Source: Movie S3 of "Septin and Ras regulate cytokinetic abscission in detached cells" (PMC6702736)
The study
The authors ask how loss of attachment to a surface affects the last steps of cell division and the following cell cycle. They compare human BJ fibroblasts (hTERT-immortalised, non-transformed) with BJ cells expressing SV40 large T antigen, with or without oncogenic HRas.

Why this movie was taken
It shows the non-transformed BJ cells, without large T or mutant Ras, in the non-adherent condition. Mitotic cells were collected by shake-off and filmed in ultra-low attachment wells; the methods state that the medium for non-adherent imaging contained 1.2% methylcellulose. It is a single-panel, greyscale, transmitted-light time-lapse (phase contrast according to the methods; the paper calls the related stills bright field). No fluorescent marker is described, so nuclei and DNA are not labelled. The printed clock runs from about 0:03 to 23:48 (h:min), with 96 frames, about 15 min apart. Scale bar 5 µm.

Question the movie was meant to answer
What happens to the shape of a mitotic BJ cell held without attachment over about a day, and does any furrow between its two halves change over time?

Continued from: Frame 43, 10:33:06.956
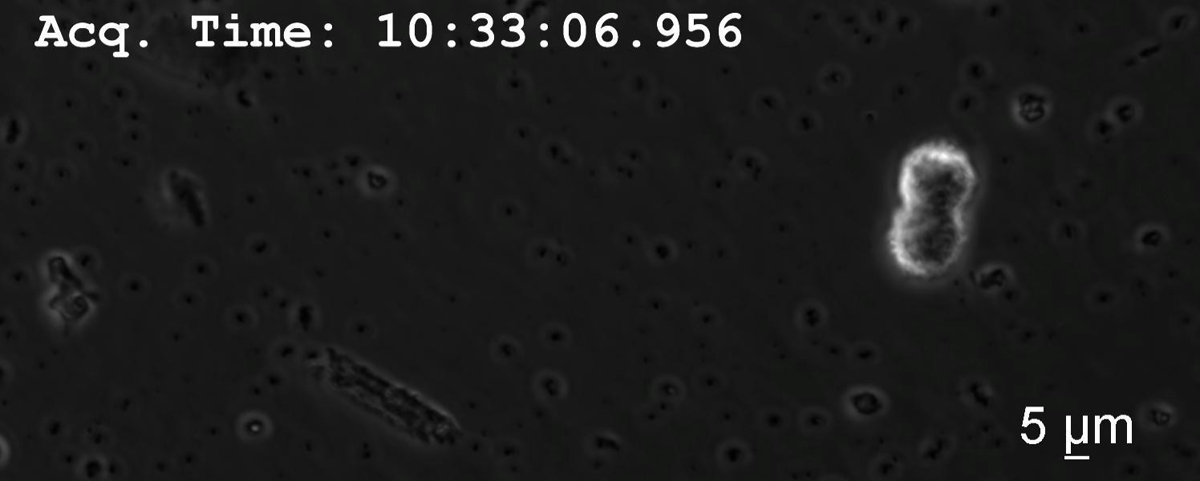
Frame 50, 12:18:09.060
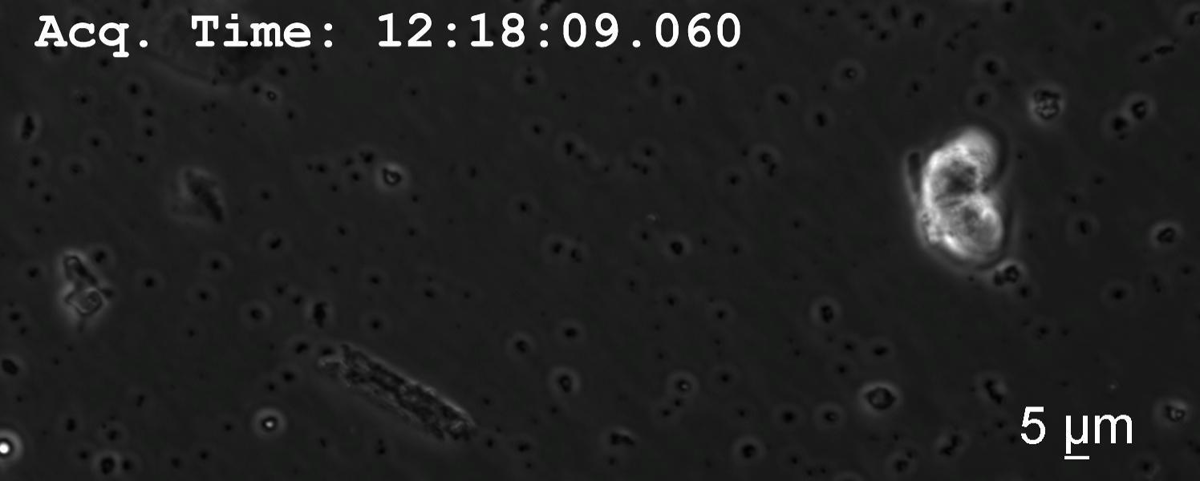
The fibroblast has entered a more vigorous phase of shape change, now involving both lobes. It first lengthened, reaching about 35 µm including knobbly outgrowths at both poles by 11:33, with its waist narrowed to roughly 9 µm. By 11:48 it had shortened, bent and put out a smooth, pale sphere about 8 µm across from one lobe, while the other lobe gained a ragged veil. The sphere was replaced by a differently placed outgrowth at 12:03, and smooth pale caps now cover parts of both lobes.

Probably, strong actomyosin contraction is driving cytoplasm into areas of weakly attached membrane, making large blebs that turn over within about 15-30 minutes. Detachment could favour this, but early apoptosis can also cause blebbing and cannot be excluded.

The waist now folds sharply on one flank, with a dark line between the lobes. This revives the possibility of a partition, although bending could crease a continuous cell; separation is still not visible. The 10:33 retraction was therefore a pause, not an end to blebbing.

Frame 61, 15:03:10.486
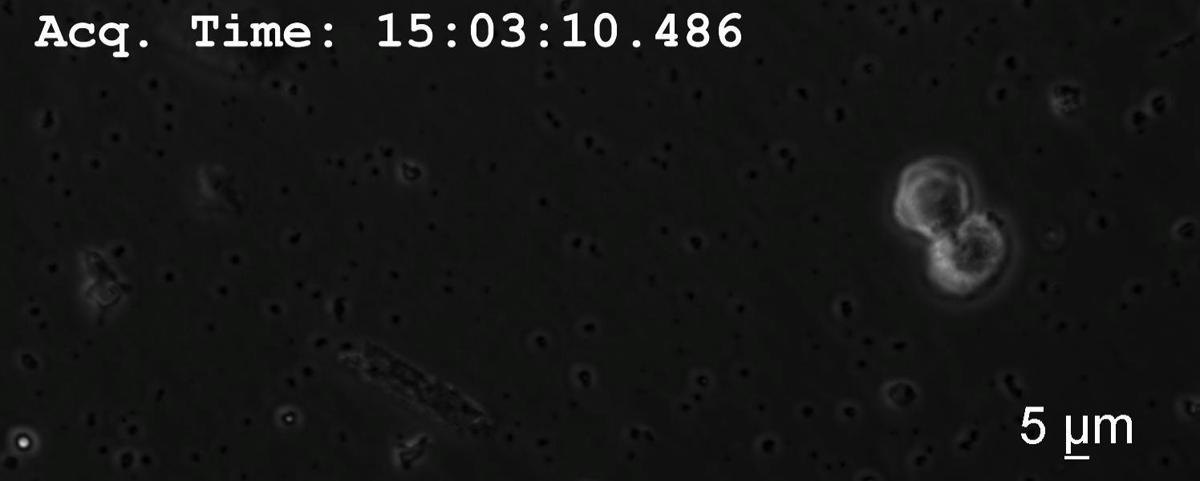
The fibroblast went on making giant blebs, each replaced by another at a different place within about 15-30 minutes. A dark, knobbly outgrowth at 12:48 was a shrunken remnant by 13:03, when a smooth 8 µm sphere stood at the opposite pole. By 13:18 that pole was ragged and a sphere of at least 10 µm had formed near the first pole. Others followed on one flank at 13:48 and 14:18. Between them the cell looked compact at 14:03, perhaps partly end-on, and at 14:33 was about 24 µm long with a crumpled edge, no sphere and no clear waist.

The two rounded bodies now seen, each about 15 µm across and joined by a neck of roughly 6-7 µm, need not be late cytokinesis. At 14:48 a smooth sphere about 12 µm across stood out from the side of a granular body about 21 µm long; the pale half now lies where that sphere was and is larger. So it is probably a giant bleb still filling, with the whole granular body, both original lobes included, seen foreshortened opposite. The original lobes themselves remain a weaker alternative. Probably, actomyosin contraction drives cytoplasm through whichever patch of cortex is weakest, and the cortex then reassembles there. Early apoptosis remains possible, but the cell has not visibly fragmented.

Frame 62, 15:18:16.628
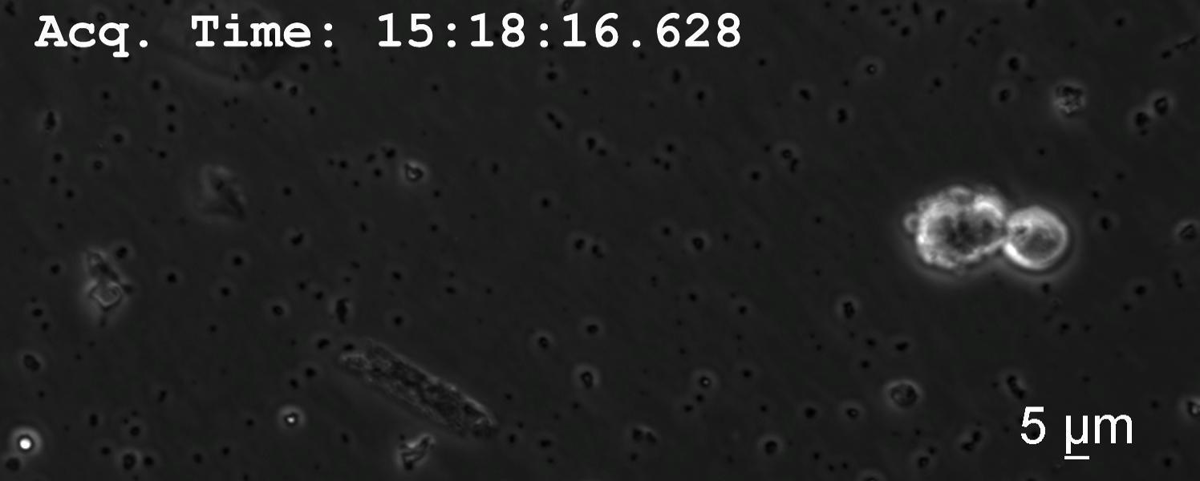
The fibroblast has gone from two similar halves to a clearly unequal pair in 15 minutes, while staying joined at a neck of about 5 µm, the narrowest so far. One half is now a granular body about 17-18 µm across, covered in knobs and a roughly 3.5 µm round bleb; the other is a smooth sphere about 13 µm across. The sphere is probably a giant bleb: either the earlier one shrinking as its cytoplasm returns to the body, or a new one, since these blebs have been replaced within 15-30 minutes. Treated as spheres, the halves have nearly the same combined volume as before, which fits cytoplasm passing through an open neck, although tilt and the softer earlier image make the sizes rough.

If so, this is the neck of a bleb rather than the cleavage furrow, and it says nothing about a partition between the two original lobes. The cell also turned by at least 40 degrees, so I cannot tell which half grew. Dark granules near the neck inside the sphere would also fit an original lobe. Separation is not visible, and early apoptosis remains possible.

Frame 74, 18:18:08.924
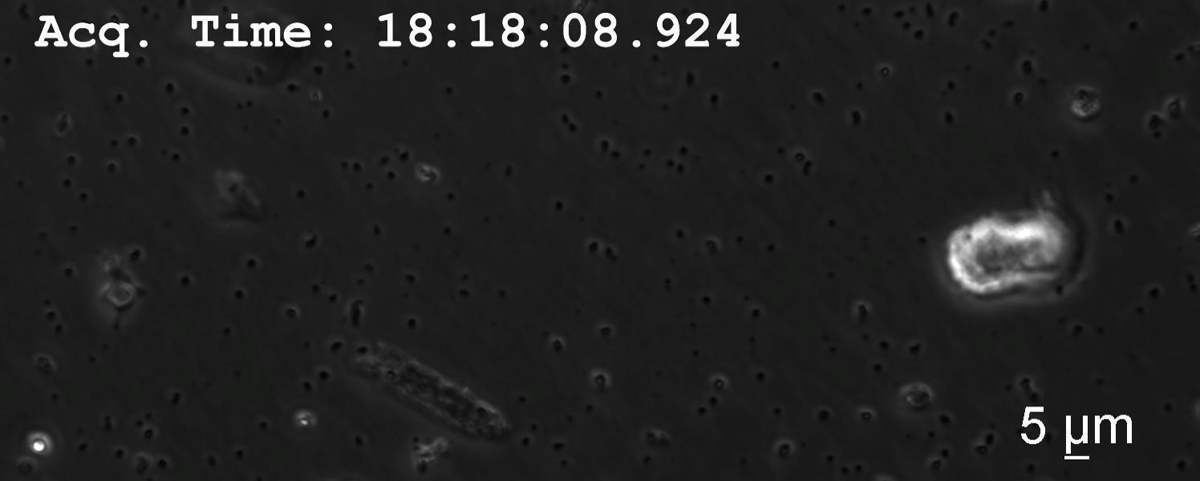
The fibroblast has withdrawn its giant blebs and become one calmer, capsule-like body. The sphere of 15:18 was already gone at 15:33, when a two-lobed granular body about 29 µm long carried only a ragged patch at one pole. By 15:48 a new smooth sphere about 13 µm across had filled at that same end, beside a granular part that was itself elongated, about 22 by 14 µm. The sphere became granular and crinkled at 16:03, and by 16:18 dark granular interior ran across a 29 µm body with a shallow waist and a ragged outgrowth on one flank. Such repeated filling and withdrawal is best explained by giant blebs, each drawn back as actomyosin regrows beneath its membrane. The tight neck at 15:18 was therefore probably a bleb neck and not cytokinetic progress.

After a tilted, compact view at 16:48, the cell stayed about 25 µm long, with much less blebbing and one small projection near a pole. Cortical tension and membrane attachment have probably rebalanced; this recovery argues against progressing apoptosis. Faint notches now flank a roughly 12 µm waist, so furrow relaxation is plausible but incomplete, and tilt blurs one end.

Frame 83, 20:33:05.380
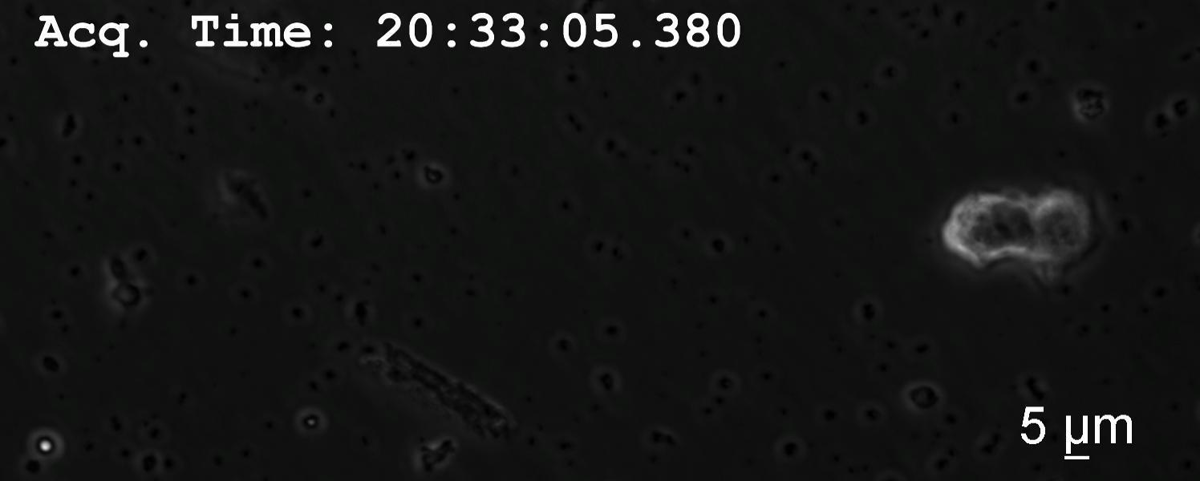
The fibroblast has resumed giant blebbing, then returned to two clear lobes, so the calm at 18:18 was a pause rather than a lasting rebalancing. A smooth sphere about 12 µm across stood on one flank near the waist at 19:03 and was gone by 19:33. A knobbly, 8-9 µm outgrowth followed on the opposite flank at 20:03, and only a small fringe remains there now. Probably, actomyosin pressure repeatedly pushes cytoplasm through weak cortex, which then reassembles and pulls it back. The first bleb had dark material at its base, so granules inside the earlier 13 µm sphere do not favour an original lobe; the bleb reading is stronger.

The body is now about 30 µm long, with a waist near 10 µm and lobes near 14 µm, so neither separation nor lasting furrow regression is evident after twenty hours. A pale arc crosses the waist along one lobe's edge, keeping a partition possible, although overlapping lobes in this dimmer view could produce it. Repeated recovery still argues against advancing apoptosis.

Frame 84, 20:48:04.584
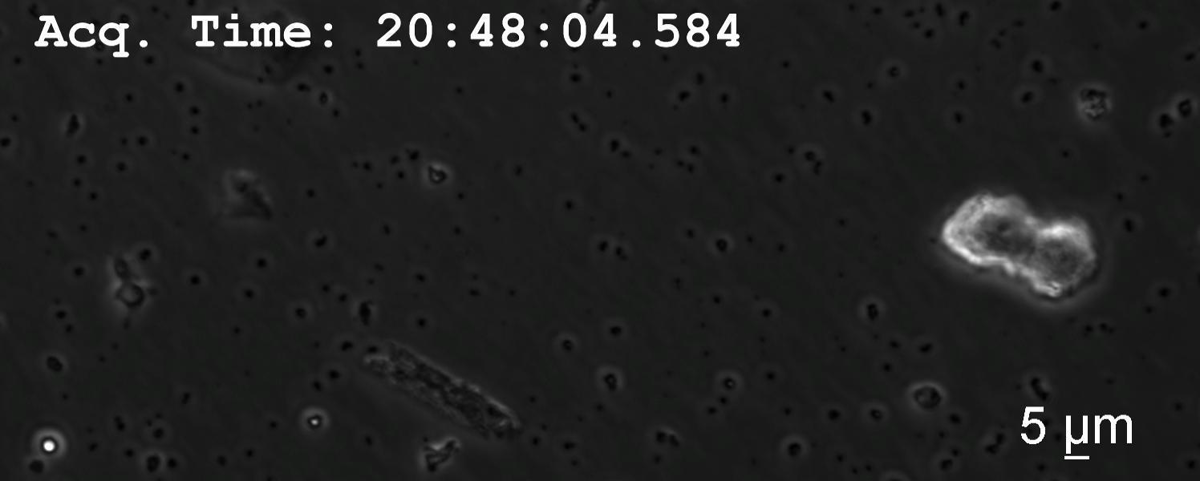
The fibroblast has kept its two joined lobes and waist while the last of the recent outgrowth has largely been taken back. The faint fringe beside one lobe is now a bright, crinkled edge, as expected if reassembled actomyosin is gathering surplus bleb membrane into folds. A smooth bulge of roughly 4 µm stands out on the other lobe near the waist, probably a small new bleb, so cortical turnover seems to continue at lower intensity, although tilt could expose an existing bump.

The body swung by about 20 degrees while nearby debris barely moved, so it is still not firmly anchored. It remains about 30 µm long, with a waist of roughly 10-11 µm; that small difference from before is within the effect of turning and better focus. The pale arc is now mainly a bright cap at one lobe's edge, with only a faint boundary across the waist. That fits overlapping lobes or a surface fold and weakens the partition suggestion without excluding it.

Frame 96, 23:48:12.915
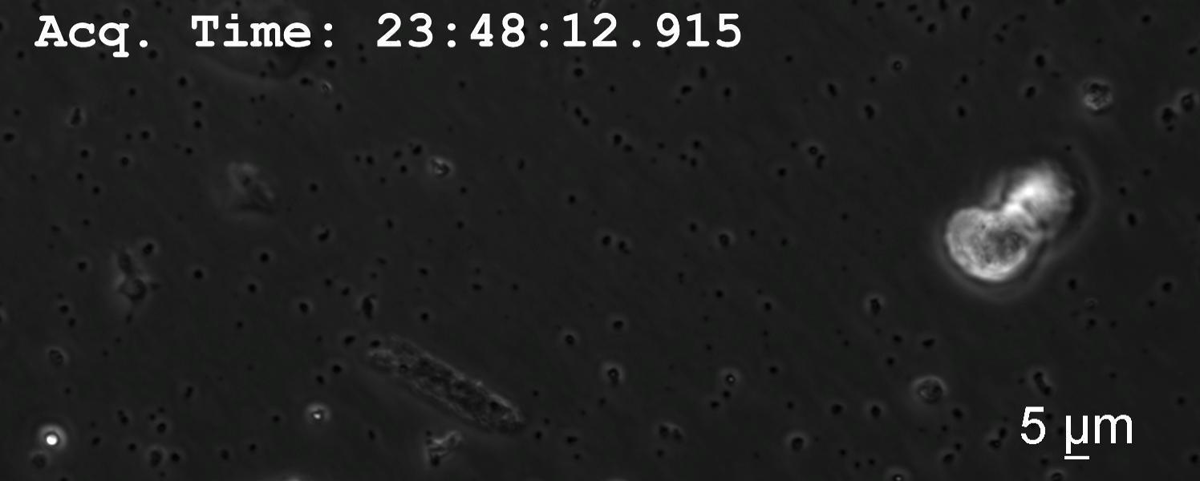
The fibroblast first resumed giant blebbing, then ended the recording as it began: two joined lobes, neither separated nor rounded into one sphere after almost 24 hours. A smooth, pale bleb about 11 µm across stood on one pole at 21:03, in line with both lobes. At 21:18 it had shrunk to a crinkled cap, while a round knob of about 4-5 µm rose near the waist. At 21:33 a sphere of about 12 µm stood again on that same pole, and by 21:48 it too was gone. The lobe behind it looked smaller while the second sphere was out, so its cytoplasm probably came mainly from that lobe, though tilt makes this rough. Probably, one weak patch of polar cortex gave way twice and was rebuilt each time by actomyosin.

Beside the bleb at 21:03 the waist between the lobes was about 8-9 µm across, the narrowest clear view of it, with bright edges flanking both lobes. So the furrow had not regressed.

After 21:48 only small bulges remained. The cell turned by about 60 degrees overall and tilted one lobe out of focus, so the compact shape at 23:18 was probably a near end-on view; both lobes are distinct again from 23:33. The focused lobe is now smooth and granular, suggesting a calmer cortex and no visible fragmentation. A stable equatorial cortex, perhaps septin-based, probably held the furrow without completing it. The lobe edge crossing the waist could be overlap or a partition, so two closely pressed daughters, or one binucleate cell, cannot be distinguished without membrane and DNA labels.

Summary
In cytokinesis, RhoA-directed actomyosin normally pulls in a furrow, a midbody bridge forms, and ESCRT-III cuts it. In fibroblasts, integrin signalling is needed to bring ESCRT proteins to the midbody (PMC5058720), and respreading daughters also pull on the bridge. This suspended BJ fibroblast entered the recording already furrowed, at 0:03, and never visibly separated. For about eight hours it remained a two-lobed body roughly 25-30 µm long with a waist mostly 10-14 µm across. The waist faded and returned as the unanchored cell rocked and turned.

From about 8:30 the cortex became unstable. Giant blebs formed and were restructured or withdrawn in episodes at about 8:30-10:30, 11:30-16:15, 19:00-20:30 and 21:00-21:45. In the second episode a new sphere appeared at a different place every 15-30 minutes. Probably, actomyosin pressure pushed cytoplasm through weak cortex, which then reassembled. At 15:03-15:18 the cell resembled two bodies joined by a 5-7 µm neck, but that neck probably belonged to a bleb: the sphere was gone at 15:33, refilled by 15:48 and withdrawn by 16:18. After two last polar spheres, at 21:03 and 21:33, the cell ended calmer and two-lobed at 23:48, without spreading or visibly fragmenting.

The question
The movie answers this partly. The cell kept a furrowed, two-lobed outline for most of the day, interrupted by large blebs. The waist between the lobes varied between roughly 8 and 14 µm, without steady deepening or lasting regression. The furrow shown at 0:03 is weak at 3:18 and 7:33, clear at 10:33, confused by blebbing at 14:33 and 15:18, shallow at 18:18, distinct again at 20:33, clearest and narrowest at 21:03, and distinct at 23:48. Turning accounts for some of these changes, so partial relaxation and re-ingression cannot be excluded. A capsule outline is not proof of regression: a BJ-LT-Ras pair filmed unattached in a companion movie also alternates between dumbbell and capsule. In other work, unattached BJ cells ingress to about 5 µm and reach a CEP55-positive midbody before stopping (PMC5058720); midbody proteins then disappear within three hours while septin-7 stays at the furrow (PMC5823655). The persistence seen here fits such a held furrow, but whether a partition exists, and whether there are two nuclei, remains unanswered. One cell cannot show how typical this is.

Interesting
First, giant blebbing began only after eight hours and came in bouts. It could reflect changing RhoA activity, weakening membrane-cortex attachment or reversible stress. I am confident of the bouts and of the smooth spheres as blebs, less so of the cause. Imaging labelled actin, myosin and ezrin, with a caspase reporter and ROCK inhibition, would test this.

Second, the waist outlasted every bleb. Cytoplasm clearly moved into and out of blebs, yet the two lobes stayed distinct, and at 21:33 the lobe bearing the bleb looked smaller than the other, as if it alone had supplied the fluid. That could mean a partition or a tight neck between the lobes. Confidence is low because of tilt. Photoactivating a cytoplasmic protein in one lobe, with membrane, septin and DNA labels, would test whether the lobes are connected.

Third, the cell may have enlarged: its body lengthened to about 30 µm by 20:33, and its focused lobe at 23:48 looks larger than the early lobes. This could mean growth without separation, or swelling. Confidence is low because of tilt and halo. Three-dimensional volume and dry-mass measurements, with a cell-cycle reporter, would test it.

